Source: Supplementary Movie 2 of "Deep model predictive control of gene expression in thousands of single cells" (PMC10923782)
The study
The authors grow E. coli MG1655 (fliC deleted) in a mother machine, where one mother cell sits at the dead end of each chamber. The CcaSR optogenetic system drives GFP: green light activates expression, red light represses it. Every 5 min cells are imaged and segmented, and a neural-network model predictive controller (2 h horizon) picks red or green light for each chamber.

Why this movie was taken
To test giving each cell its own target. Each pixel of a 100 × 100 synthetic movie is one mother cell's fluorescence target, a sinewave whose phase depends on pixel position. Cells (n = 10,000) come from three pooled experiments with pixel assignments shuffled, so neighbouring pixels are not physical neighbours. Left: objectives. Centre: measured GFP. Right: two example cells, each with a GFP chamber image (mother outlined in white), objective (white curve), measured fluorescence (green curve) and light applied (red/green bar). Only red light is given until 3 h, then control starts. Clock is printed; no scale bar.

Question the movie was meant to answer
How does each cell's fluorescence compare with its assigned objective over time?

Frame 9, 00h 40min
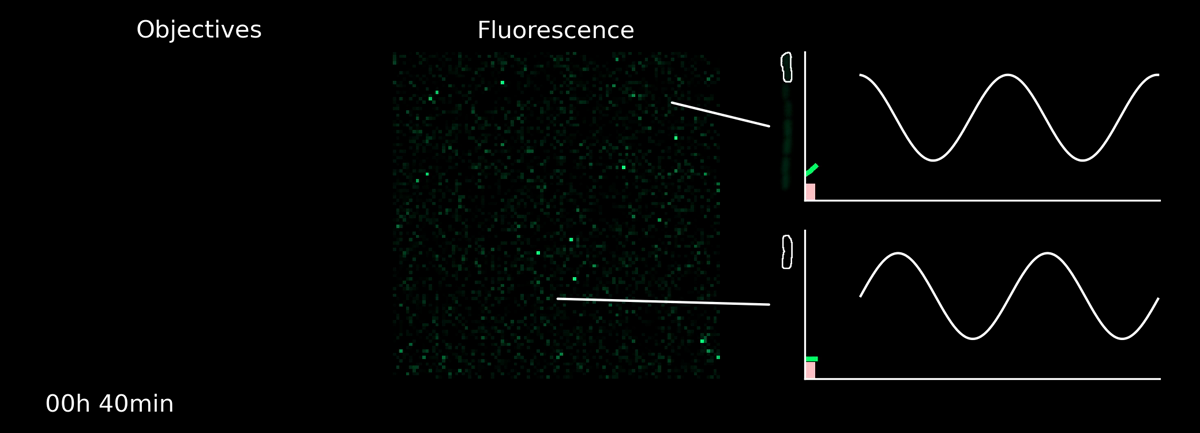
Each mother cell here carries a light-operated gene switch. From other work, the sensor kinase CcaS, using a bilin chromophore, becomes active in green light and phosphorylates CcaR, which turns on the output promoter, here driving GFP. Red light returns CcaS to its inactive form. GFP is usually stable, so a cell can raise its level by synthesis but lowers it mainly by growing and dividing, which dilutes the protein. Transcription, translation and GFP maturation add delay, so the controller must choose light ahead of time. The experiment asks whether thousands of cells, each with its own noise and growth rate, can follow sinewaves of different phase.

At 40 min the population is held in the repressed state: both example cells have received only red light, no objective is yet displayed, and most mothers carry little GFP. A scattered minority is brighter, showing that identical light does not give identical expression; leaky transcription, inherited GFP or slow growth could explain these cells. The two examples already differ. The lower mother stays low and flat, whereas the upper one starts higher and rises slightly despite red light, with faint GFP in its chamber-mates. That rise may reflect leak, maturation of existing GFP, weaker dilution or measurement noise.

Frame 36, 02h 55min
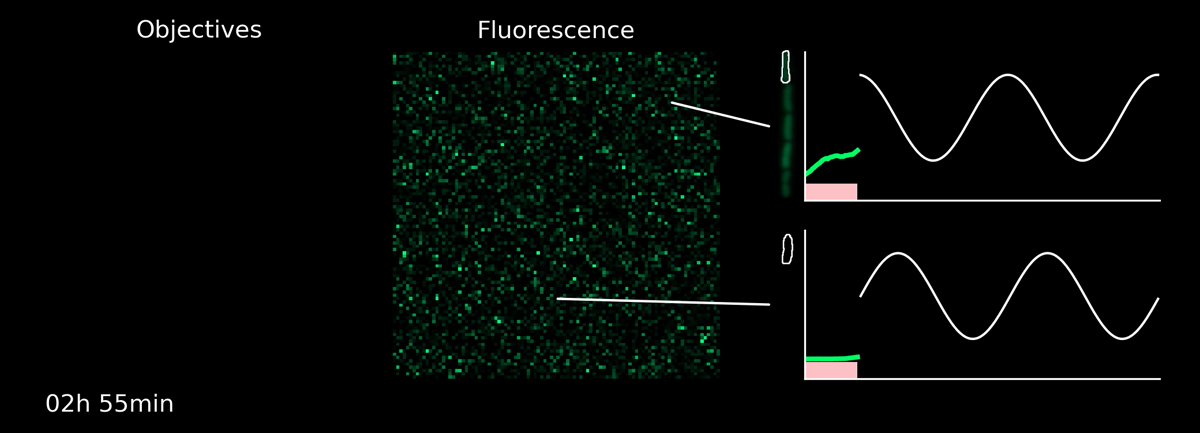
Red light is restraining the reporter without silencing it. With no green light given to either example cell, GFP rises gradually across much of the population and its cell-to-cell spread widens: cells with detectable signal grow from about an eighth to about three-fifths, and the rise slows with time. The upper mother climbs until about 1.5 h, nearly levels off, then edges up again. The lower mother stays near the floor, with only a slight late upturn.

Both mothers' outlines shorten and lengthen every 20–40 min, consistent with growth and division, so dilution is operating. GFP can rise only if synthesis outpaces it, and the upper cell's plateau suggests the two nearly balanced. The few dozen cells that began bright almost all stay bright, so simple dilution of inherited GFP does not explain them; they probably keep making GFP or are not growing.

A rise this long and widespread makes measurement noise or leftover GFP maturation, suggested earlier, unlikely as the main cause. Leaky transcription approaching a new steady state is more likely, perhaps as cells adapt to the device or because imaging light partly activates CcaS; the movie cannot separate these. Control will therefore start from very different GFP levels.

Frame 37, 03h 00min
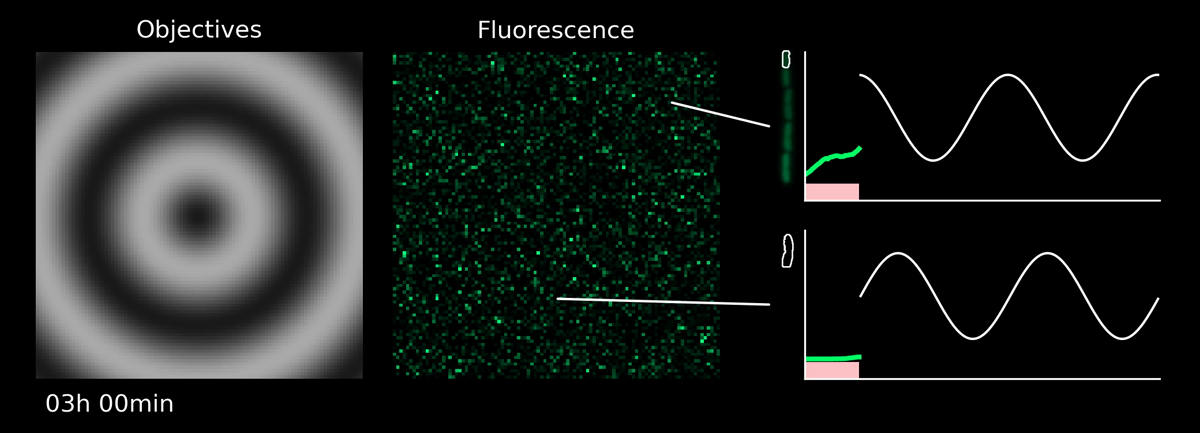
The cells are only now being given their individual targets, and their GFP has not yet had time to respond. The population's fluorescence is essentially as it was 5 min ago and bears no trace of the ringed objective, the expected baseline for cells that share one red-light history but differ in phase.

Both example cells begin below target. The upper mother's objective starts at its peak while its GFP is only just above the wave's trough; the lower mother's starts midway and rising while its GFP is near the floor. Both probably need green light, but their light records still show only red.

The upper mother's outline has shortened to about half, so it has very likely divided, while the lower one is pinched at its waist, consistent with septation. The upper trace barely changes, as expected if the readout tracks concentration: division shares out GFP and volume together. This refines the earlier wording: growth does the diluting, not division itself.

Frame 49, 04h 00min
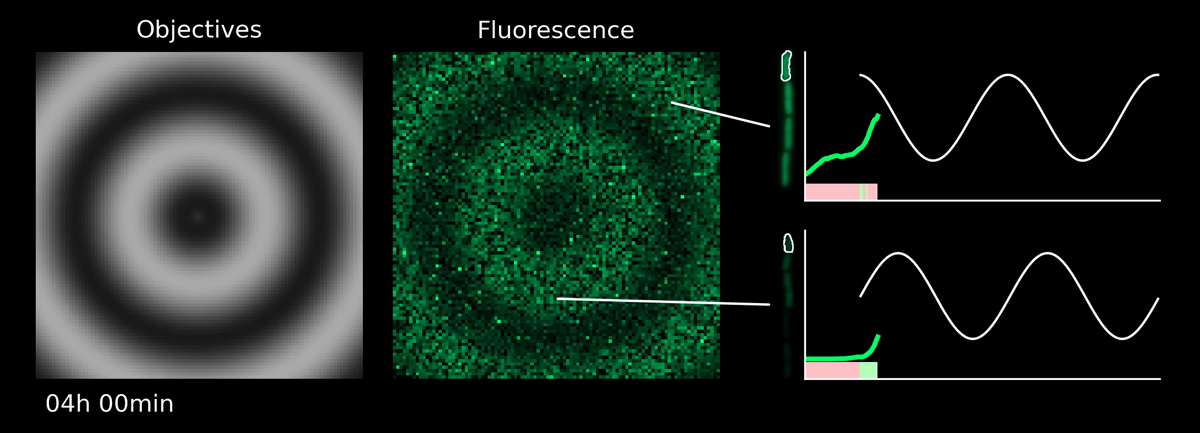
Green light has switched the reporter on selectively, and the population now sorts by the target each cell was given. GFP barely changes for about 15 min, high-target cells begin to pull away from low-target ones by about 3h15–3h20, and the rings show clearly by 4h. That lag fits CcaR phosphorylation, transcription, translation and GFP maturation in series. Because neighbouring pixels are not physical neighbours, the rings must come from each cell's own light history, not from signalling between cells. Graininess within each band shows that cell-to-cell differences persist.

The upper mother received brief green pulses, then red while still below its falling target. Its GFP keeps climbing, probably from remaining mRNA and maturing GFP, which is why the controller must stop early. The lower mother, under sustained green, has only reached its wave's trough level, limited by its low start and synthesis rate. Its early shortening supports the septation suggested before. Chamber-mates brighten too, as expected under shared light.

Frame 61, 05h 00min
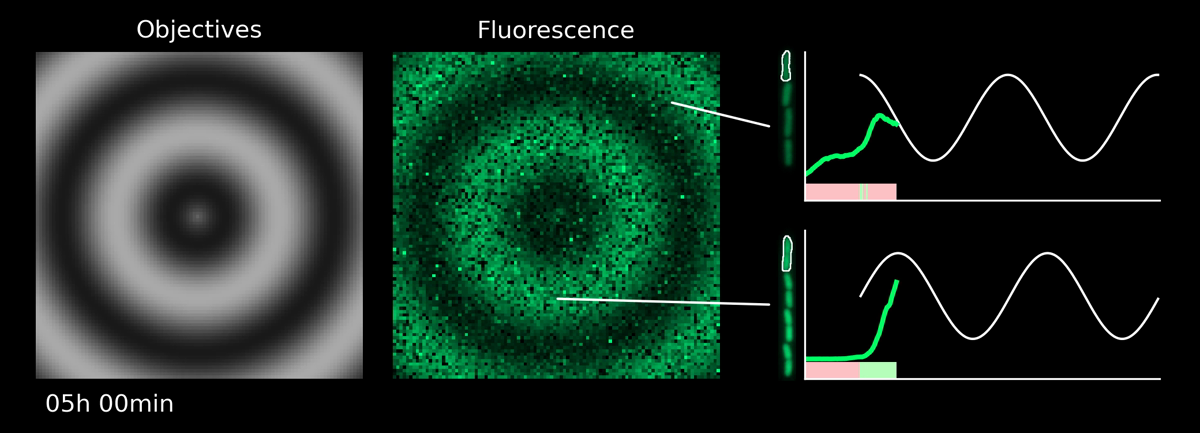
The two arms of the switch now show their different speeds: GFP builds up quickly under green light but falls slowly under red. The lower mother, on unbroken green, climbs steeply, though it is still short of its target's peak. Its chamber-mates brighten with it. The upper mother, on red, peaks just after 4h and then declines gently. Its falling objective meets it near 5h, so stopping green early paid off.

The upper outline shortens at about 4h10 and again at about 4h50, a cell cycle of about 40 min, and elongates at about 1.3 per hour in between. Dilution alone should then have removed more than half of its GFP, yet the signal above its floor drops only about an eighth. Synthesis or maturation must still offset much of the dilution, probably leaky expression plus remaining mRNA.

Across the population, cells in bright bands gain GFP while those in dark bands stay low, sharpening the rings. Scattered misfits persist on both sides, perhaps because of differing growth or promoter response. The central cells remain dim although their target has begun rising, as expected from the response lag.

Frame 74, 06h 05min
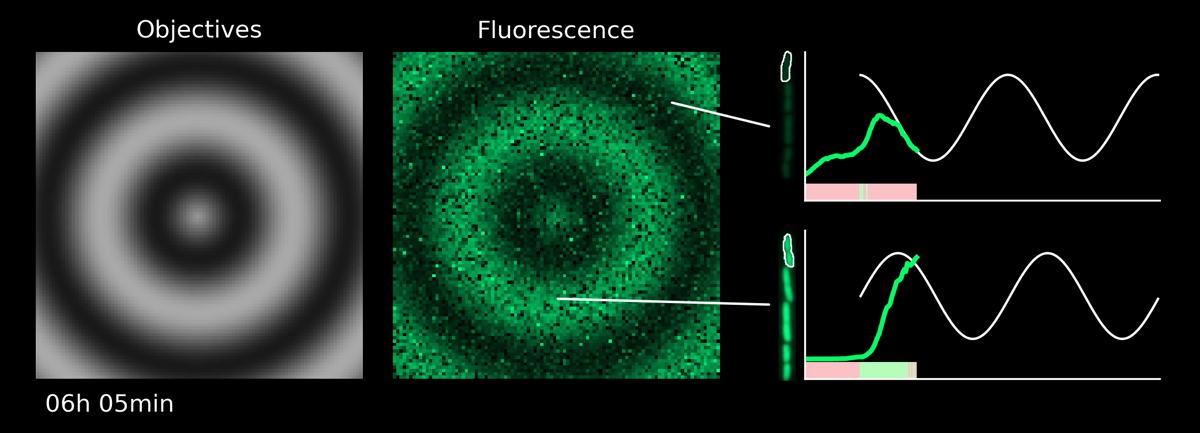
The cells are now passing through their cycles in phase order, so the bright ring expands outward with no signal or cell moving: mothers inside it dim as their targets fall, while those outside it brighten. The central cells, still dim at 5h, accumulate GFP and about double by 6h, staying slightly behind their rising target, in line with the predicted lag.

The upper mother follows its falling target closely under continuous red. Its GFP above the floor drops by almost half, much faster than in the previous hour, which supports the idea that remaining mRNA had been slowing the decline. Its outline shortens at about 5h10 and 5h35, so growth is rapid and dilution alone would remove still more; leaky synthesis probably persists. The trace is nearing its pre-control plateau, so leak may limit how low it can go.

The lower mother's rise slows under green, probably because dilution grows with GFP concentration. It meets its target about an hour after the target's peak. Red pulses first break the green from about 5h35, and GFP slightly overshoots while synthesis and maturation run down.

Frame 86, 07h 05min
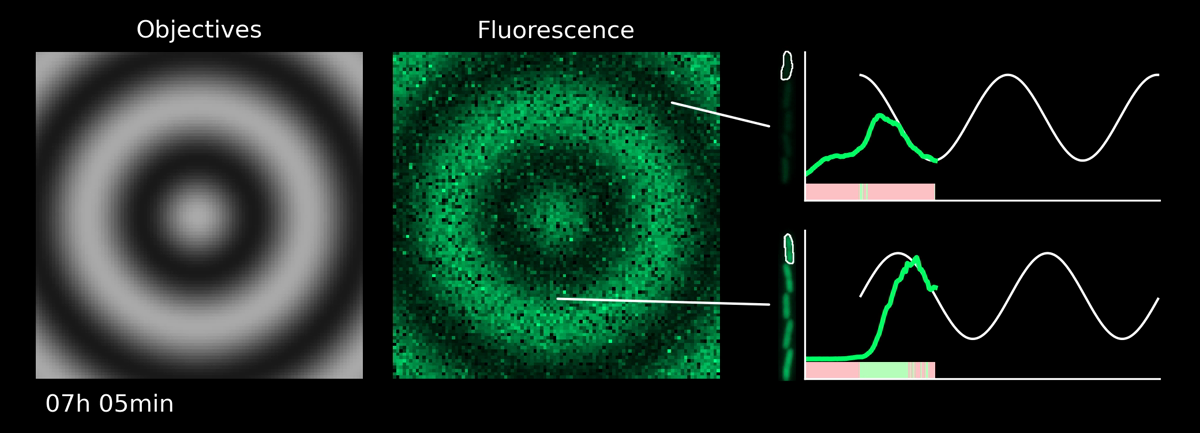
The cells are now completing the downward half of their waves, using growth as the off-switch. The lower mother's GFP peaks near 6h05, then drops by nearly a third by 6h45 before levelling off slightly above its falling target. Its light record alternates red with brief green pulses. Since dilution over roughly one cell cycle could halve GFP, these pulses probably sustain enough synthesis to keep the fall from outrunning the target. The final flattening may reflect recent pulses, slower growth or noise.

The upper mother stays on continuous red, loses about two-fifths of its GFP and settles at its target's trough at about 7h. Its GFP dips slightly below the pre-control plateau, which weakens my suggestion that the plateau marked its leak floor. Its target is about to rise, yet no green light has come, so its response may lag.

Across the population, central mothers brighten while cells along the ring's inner edge dim. Scattered dim cells within the bright band still fall short of their targets.

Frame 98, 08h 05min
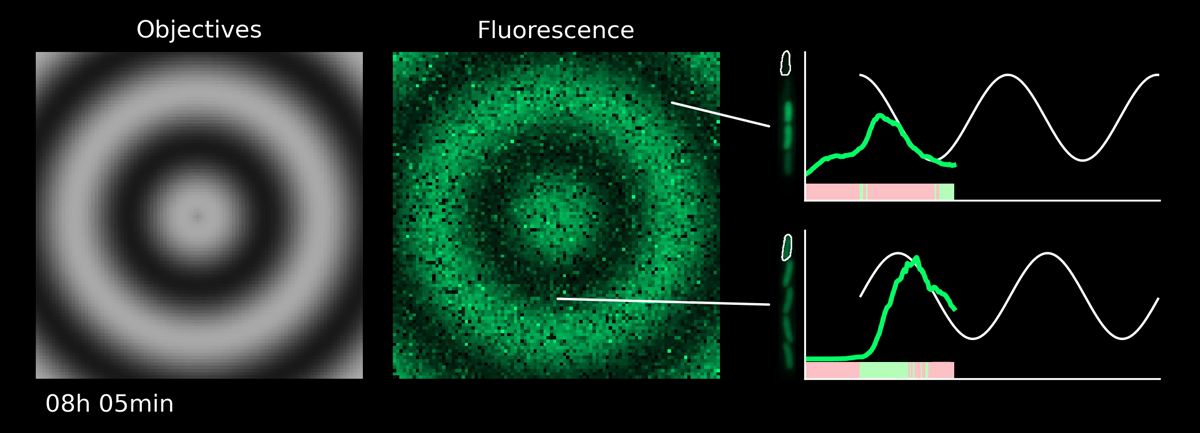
The two mothers now show opposite timing limits: one cannot restart synthesis quickly, while the other cannot shed GFP quickly. The upper mother receives a brief green pulse at about 7h, then sustained green from about 7h15, yet its GFP drifts down and only flattens by 8h05, leaving it below its rising target. Some chamber-mates farther from the dead end clearly brighten by then, so the light is reaching this chamber and working in those neighbours, while cells next to the mother stay as dim as she is. The mother's longer lag probably reflects a state she shares with her nearest relatives, such as low CcaS/CcaR or noisy transcription.

The lower mother, under red, nearly plateaus until about 7h25, then declines but stays above its target. Its outline shortens around 7h10 and 7h45, so it is still growing and dividing; carry-over from its last green pulses therefore explains the plateau better than the slower growth I suggested.

Across the population, the bright centre widens as more mothers accumulate GFP, and the dim band moves outward. Central cells remain bright although their target has just begun to fall.

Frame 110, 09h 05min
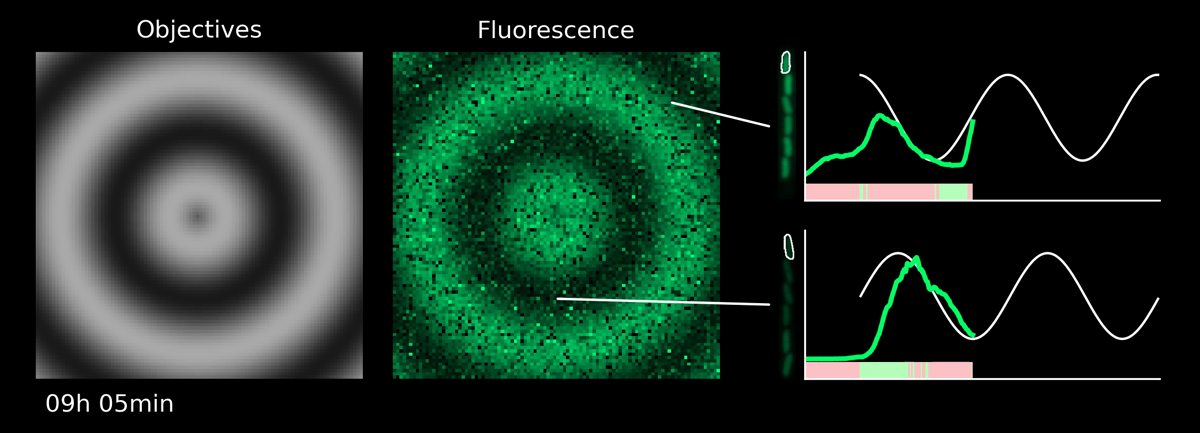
The upper mother's delayed switch has finally engaged. Its GFP stays flat until about 8h35, more than an hour into sustained green, then climbs steeply towards its rising target, which it has nearly reached by 9h05. Red light begins at about 8h45, soon after the climb starts, probably to limit overshoot from mRNA and immature GFP.

The chamber-mates help locate the delay. The bright mates become one or two strongly fluorescent, elongated cells that are gone from the chamber by 8h45, presumably pushed out by growth, and the dimmer cells left nearer the mother then brighten with her. Those are probably her recent daughters, so the sluggish state may have been inherited along the lineage; low CcaS/CcaR remains a guess.

The lower mother, on continuous red, loses about half its GFP and falls nearly to its target's trough. Its outline shortens near 8h20 and 8h50, so rapid growth keeps diluting GFP, though the decline is gentler than two doublings predict, consistent with residual synthesis.

Across the population, mothers widen the bright centre while corner cells dim as their targets fall. The innermost cells have already lost about a fifth of their GFP, close to their falling target, so a shallow dark core is starting to form.

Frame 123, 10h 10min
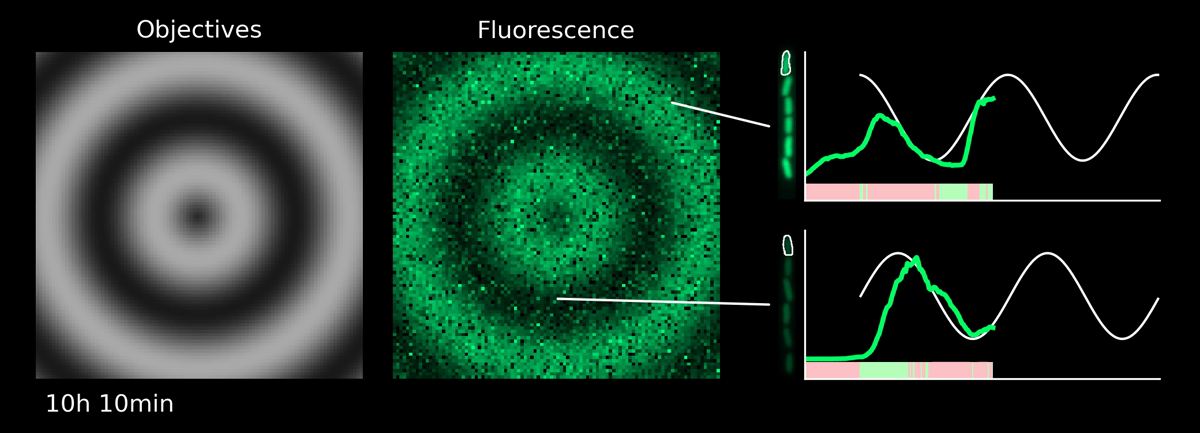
The two mothers show that light gates GFP synthesis without setting it exactly. The upper mother meets its target near 9h25, more than half an hour into red light, so mRNA and maturing GFP carried the rise. It then plateaus. Green returns around 9h25, but by 10h10 GFP has only edged up and again trails its climbing target. Its chamber-mates brighten more strongly, suggesting its weak response is partly its own. The outline shortens around 9h30 and again by 10h10, so dilution continues.

The lower mother reaches its trough near 9h15, then rises slightly along its target. A single brief green pulse at about 9h precedes the turn and another comes near 9h50, with red between. Its outline shortens near 9h25 and by 10h10 and it elongates at about 1.1 per hour, so growth has not slowed enough to explain the rise. A few minutes of green are probably enough to lift synthesis just above dilution at this low GFP level, with leak possibly adding to it.

Across the population, the innermost cells have lost about half of their GFP and form a clear dim core, their fall trailing the target by roughly 20–30 min. It is shallower than the objective, as expected for removal by dilution.

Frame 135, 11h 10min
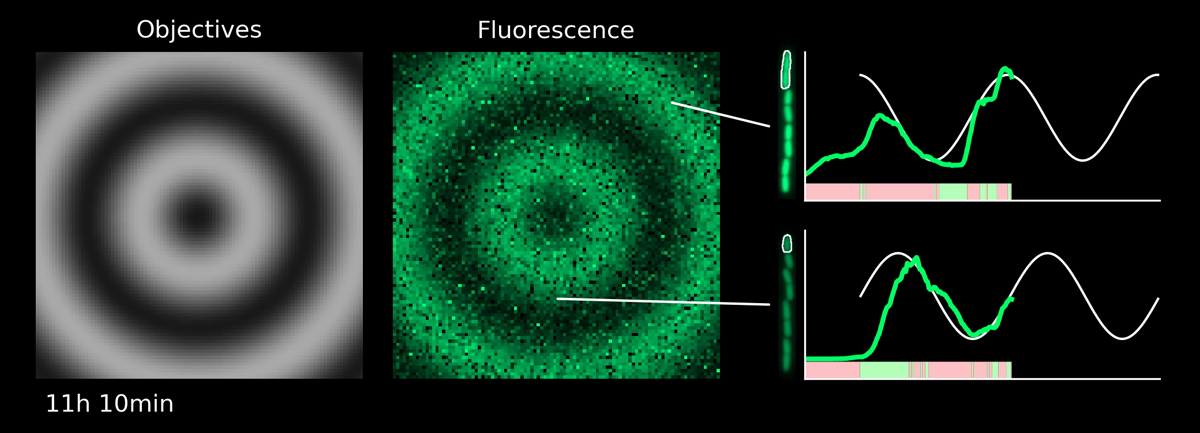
Both mothers are now making GFP faster than growth dilutes it, and the upper one shows the price of delayed synthesis: it overshoots. After only edging up at first, its GFP climbs between about 10h20 and 10h50, passes its target near the peak, then eases back to it by 11h10 as red returns. The weak response I attributed to this mother was therefore largely delay. Its lag, under an hour, is shorter than the one before 8h35, perhaps because the pathway had not fully shut down.

The lower mother climbs from about 10h30, with intermittent green light, and nearly meets its rising target. Its outline shortens near 10h40 and again near 11h10, about 30 min apart. Slower growth therefore cannot explain this climb; renewed synthesis must outpace rapid dilution.

Across the population, the innermost mothers keep losing GFP, so the dark core widens and deepens. It remains shallower than the objective, consistent with continued lag, residual synthesis and slow-diluting cells.

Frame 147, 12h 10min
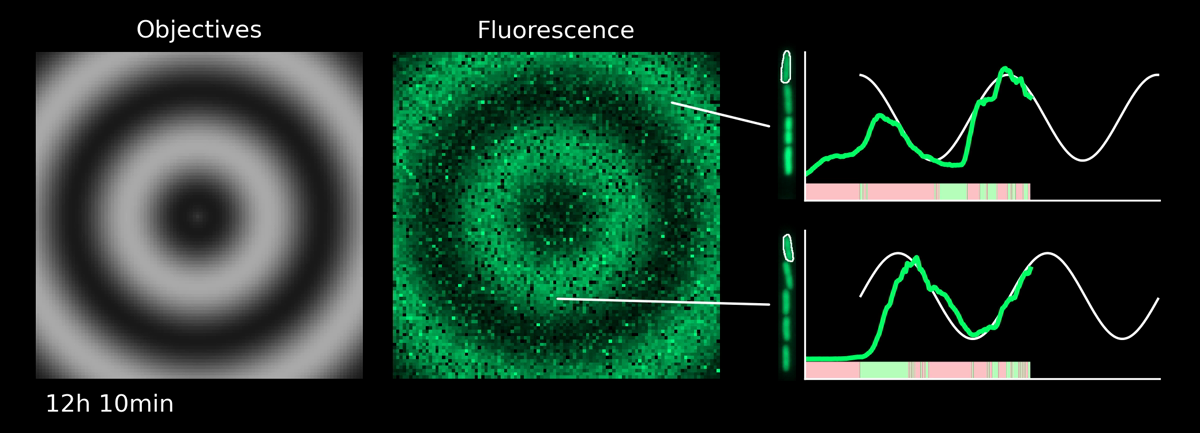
The two mothers now keep close to opposite slopes of their waves because pulsed light sets how far synthesis exceeds, or falls short of, dilution. The upper mother's outline shortens by 11h20 and again by 11h50, so she divides about every 30 min, and she elongates at about 1.1 per hour. Growth at that rate without synthesis would leave about a third of her GFP, yet it falls only by roughly a fifth and ends close to her target. Brief green pulses amid red, together with mRNA made earlier, probably turn fast dilution into a gentler descent.

The lower mother divides between 11h40 and 11h50 while her GFP keeps climbing, just below target. Her chamber-mates brighten too, supporting renewed light-driven synthesis.

Across the population, mothers around the dark core keep losing GFP, so the core widens while the bright ring shifts outward. The very central targets have begun to rise, but those cells are only now levelling off at their lowest GFP, as expected from the induction lag.

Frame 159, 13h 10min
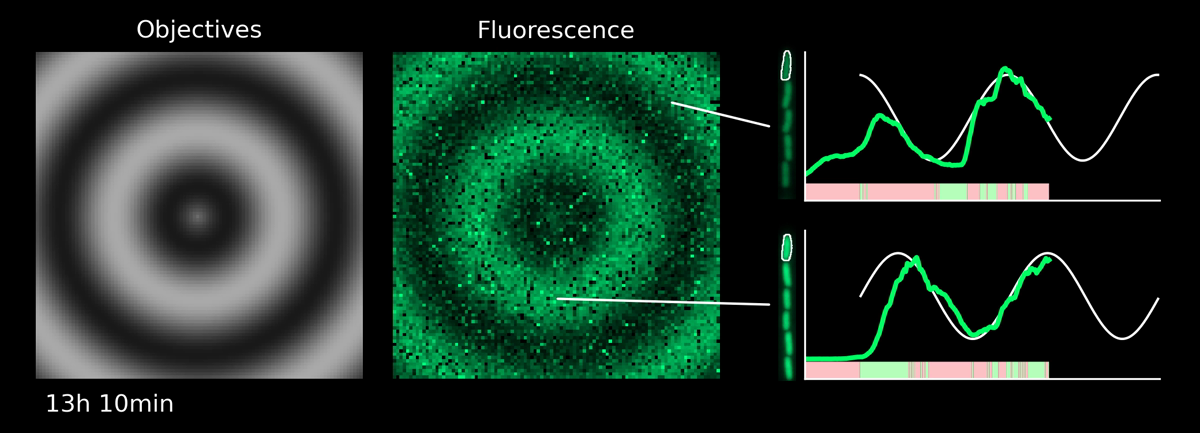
The two mothers run in near antiphase: one sheds GFP by growth while the other completes its second rise. The upper mother receives only red light, and her GFP falls steadily by about a quarter, staying close to her falling target; her chamber-mates dim too. Her outline shortens at about 12h25 and again at 12h50, so dilution alone should remove far more. Brief green pulses cannot be the whole explanation I gave for the previous descent; leaky synthesis, remaining mRNA and maturing GFP probably contribute.

The lower mother divides by 12h20, and her GFP pauses until about 12h40, then climbs under mostly green light to just below her target's peak, almost on time. Her first peak was an hour late; starting from the trough, not the floor, probably helped.

Across the population, the dark core widens as cells around the centre keep diluting GFP. Its innermost cells have already turned: their GFP about doubles, though it stays slightly below a target that has been rising for about an hour and a half. They were therefore able to restart synthesis within roughly half an hour.

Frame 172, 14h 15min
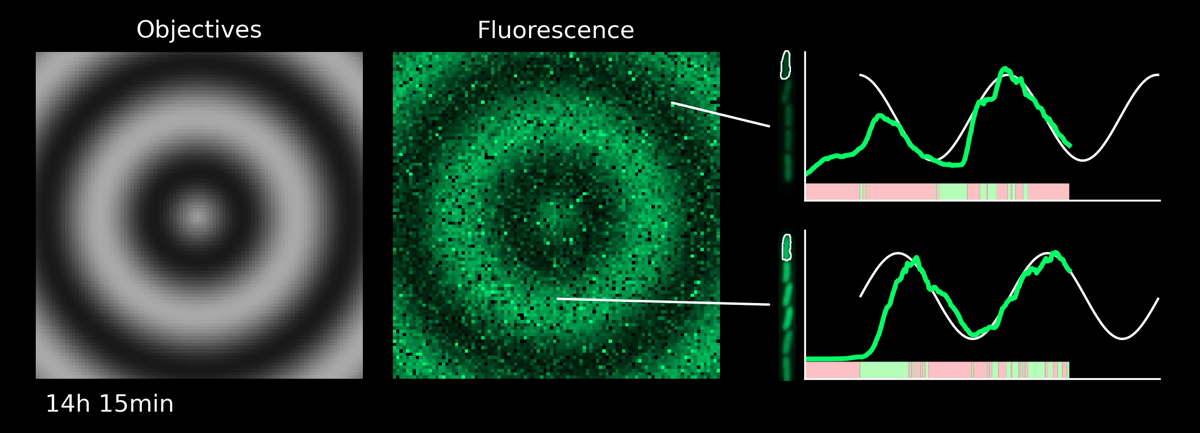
The innermost cells keep rebuilding GFP, so a central spot stands out from the dark ring and is clear by 14h15, though still slightly dimmer than its target. Their GFP trails the target by about 15–20 min, consistent with induction delay, while cells around the spot still dilute their GFP.

The upper mother, under continuous red, loses more than two-fifths of her GFP, more than in the previous hour, and stays just above her target near its trough. This speed-up probably means mRNA left from her last green pulses is running out. Her outline shortens by 13h30 and again by 13h55, so dilution alone should remove more; leak still probably cushions the fall.

The lower mother overshoots slightly, peaking near 13h40, about half an hour after her target, then falls to meet it under alternating red and green light. She divides by 13h40 and again by 14h15, so continuing growth can drive this reversal once synthesis wanes.

